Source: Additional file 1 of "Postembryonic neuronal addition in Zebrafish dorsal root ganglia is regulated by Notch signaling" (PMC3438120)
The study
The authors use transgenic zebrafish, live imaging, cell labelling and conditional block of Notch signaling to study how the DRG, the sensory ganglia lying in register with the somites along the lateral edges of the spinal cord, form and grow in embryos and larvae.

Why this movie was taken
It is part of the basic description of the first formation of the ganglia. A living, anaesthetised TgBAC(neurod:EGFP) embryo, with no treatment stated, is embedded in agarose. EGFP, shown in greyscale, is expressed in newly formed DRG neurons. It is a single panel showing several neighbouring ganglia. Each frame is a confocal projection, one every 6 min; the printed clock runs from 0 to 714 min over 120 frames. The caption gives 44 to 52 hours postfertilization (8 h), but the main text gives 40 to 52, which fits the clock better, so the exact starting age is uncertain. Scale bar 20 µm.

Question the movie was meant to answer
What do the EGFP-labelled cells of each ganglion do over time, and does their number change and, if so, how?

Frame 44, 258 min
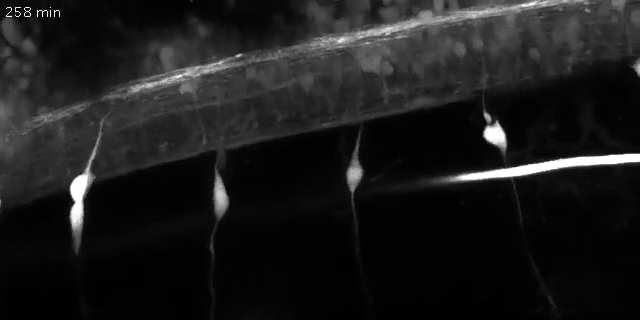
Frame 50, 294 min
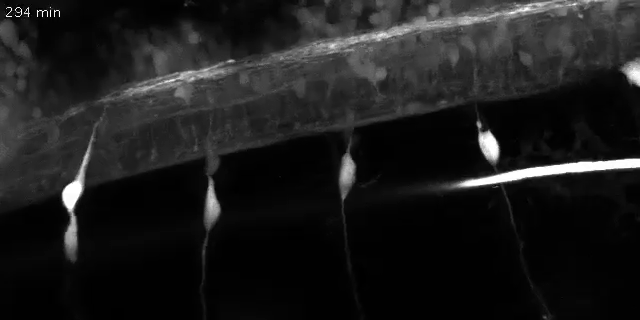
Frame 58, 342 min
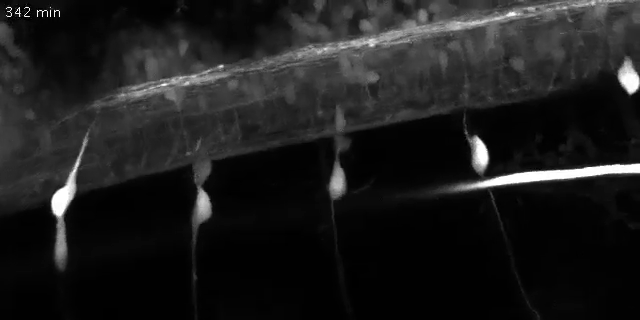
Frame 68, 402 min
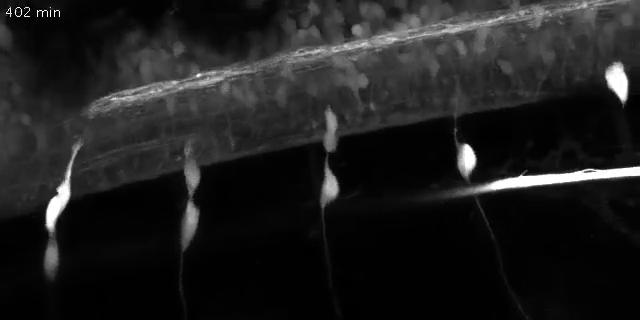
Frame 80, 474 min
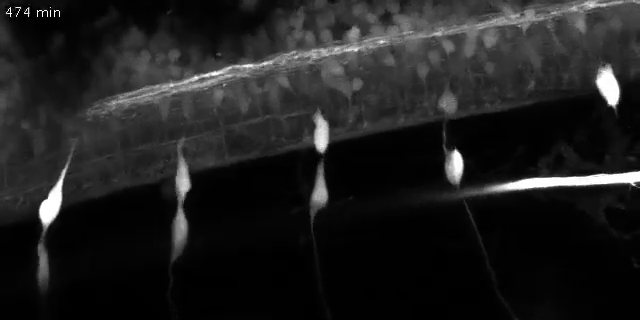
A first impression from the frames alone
Recruited neurons always appear along the founder's central axon, never on its peripheral side. All three clear recruits, and the probable third cell of the third ganglion, become visible at or over the cord edge in line with the founder's central process. None appears beside the peripheral axon. If placement were random around the founder this one-sidedness would be unlikely, though the sample is small. Inference: unlabelled crest-derived progenitors may sit in a niche at the dorsal root entry, or the central axon or its glia may hold or induce them. Gradual brightening without rounding fits newly started neurod expression.

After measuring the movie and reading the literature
New sensory neurons mostly appear cord-side
In three of the four zebrafish sensory ganglia in which a new cell body appeared during filming, it appeared between the first neuron and the spinal cord; in the fourth a body appeared on the far side, so the pattern is a tendency in one animal and its cause was not tested.

What cannot be claimed comes first. No movie labels the progenitors together with a founder/recruit pair, and no founder or axon was ablated, so a cord-side niche or induction by the axon is untested. "Always" is contradicted by the count.

The first dorsal root ganglion neuron sits below the cord, one process running up to it and another down the flank. A new body appeared in four ganglia of this one embryo. In three of four (G3, G4, G5) it appeared on the cord side and brightened over hours until it matched or outshone the first neuron. Distances were about 23-30 um in G3, 33-42 um in G4 and 41 um in G5. A probable third cell in G3 also began at the cord edge. No new soma was seen on the peripheral axons of G3 and G4 at sixfold gain; G5 could be judged only by eye because of the bright nerve.

In the fourth, G2, a body emerged on the peripheral side at frames 23-34, after a bulge on that axon. It could be an older neuron hidden by the saturated upper one, a new cell or a split; the projection cannot decide. G1 began with two cells side by side at the cord edge. Three or more of four by chance has p = 0.31; without G2, three of three has p = 0.125.

Gradual brightening at a distance fits new neurod expression in an unlabelled resident cell better than division of the first neuron in G3-G5. The paper's Fig 5A-C shows unlabelled notch1a, deltaA and deltaD cells touching the dorsal half or central process of 48 hpf neurons. In additional file 3 crest nuclei cluster at the cord edge, and the one cell that turns RFP+ lies there. But nuclei also flank that neuron on both sides and reach its peripheral end, and Fig 4 shows them all round later. A bias in where competent cells lie is thus plausible, not shown. Alignment with the axon is expected from a single-file ganglion.

A root-entry niche is disfavoured: the authors put progenitors away from the roots and without krox20/egr2, and PMC6362287 reports no Sox10+ bodies at the entry zone at 56 hpf. Founders did not move steadily away from the cord in all ganglia.

The paper shows the arrangement in Fig 1D-D'' without stating or counting it. At 18-21 dpf new neurons appear at several places. What is left as new is a small tendency, 3 of 4 events, that needs many segments scored blind with a sox10 nuclear marker.

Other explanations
(1) Chance, no positional rule: about 20%. For: 3 of 4 events has p = 0.31; one animal, neighbouring ganglia.
(2) Central axon or its glia guides or induces recruits: about 10%. For: alignment. Against: the primordium is a single-file column, so alignment is expected; no perturbation; G1's pair is together before processes are visible.
(3) Boundary-cap-like niche at the dorsal root entry: about 10%. For: G4 and G5 recruits start over the cord edge. Against: authors place progenitors apart from the roots and without krox20/egr2; PMC6362287 reports no Sox10+ bodies at the entry zone at 56 hpf.
(4) Cord neurons or projection overlap: about 5%. Against: recruits lie on the founder's process and become far brighter than nearby cord cells. The depth stack is not available, so not excluded directly.
(5) Founder division: under 5% for G3-G5; open for G2.

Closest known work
Nearest: PMC3438120 (opened), the source paper: same movie, new neurons arise de novo from resident crest-derived progenitors, and Fig 1D displays the geometry. Left as new: only the spatial tendency, 3 of 4 events.
PMC6098834 (opened at passages): sox10+ ensheathing progenitors expand with neuron number at 2-4 dpf; no side bias in the passages read.
PMC6362287 (opened at passages): one neuron with Sox10+ cells around its soma at 48 hpf; dorsal-most glia about 14.5 um from the entry zone; no boundary-cap bodies at 56 hpf.
PMC10564127, PMC9207214, PMC5397050 (opened at passages): DRG glia and entry zone; no rule for neuron position found.
PMC5333849, PMC6489353, PMC4055944: abstracts only.

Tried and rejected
G5 peripheral photometry dropped because of the bright nerve. G3 5-SD onset (68) is later than the visual onset (40-43) because of its noisy baseline; both given. Transient second lobes in G3, G4, G5 (frames 24-56) merged or shrank back and were not counted. A 'conveyor' away from a fixed cord-edge birth site: founder-edge distance about 30 to 37 um in G3 and 25 to 38 um in G4, but no steady change in G5 and a noisy edge fit, so not supported as a rule. A check failed and was replaced.

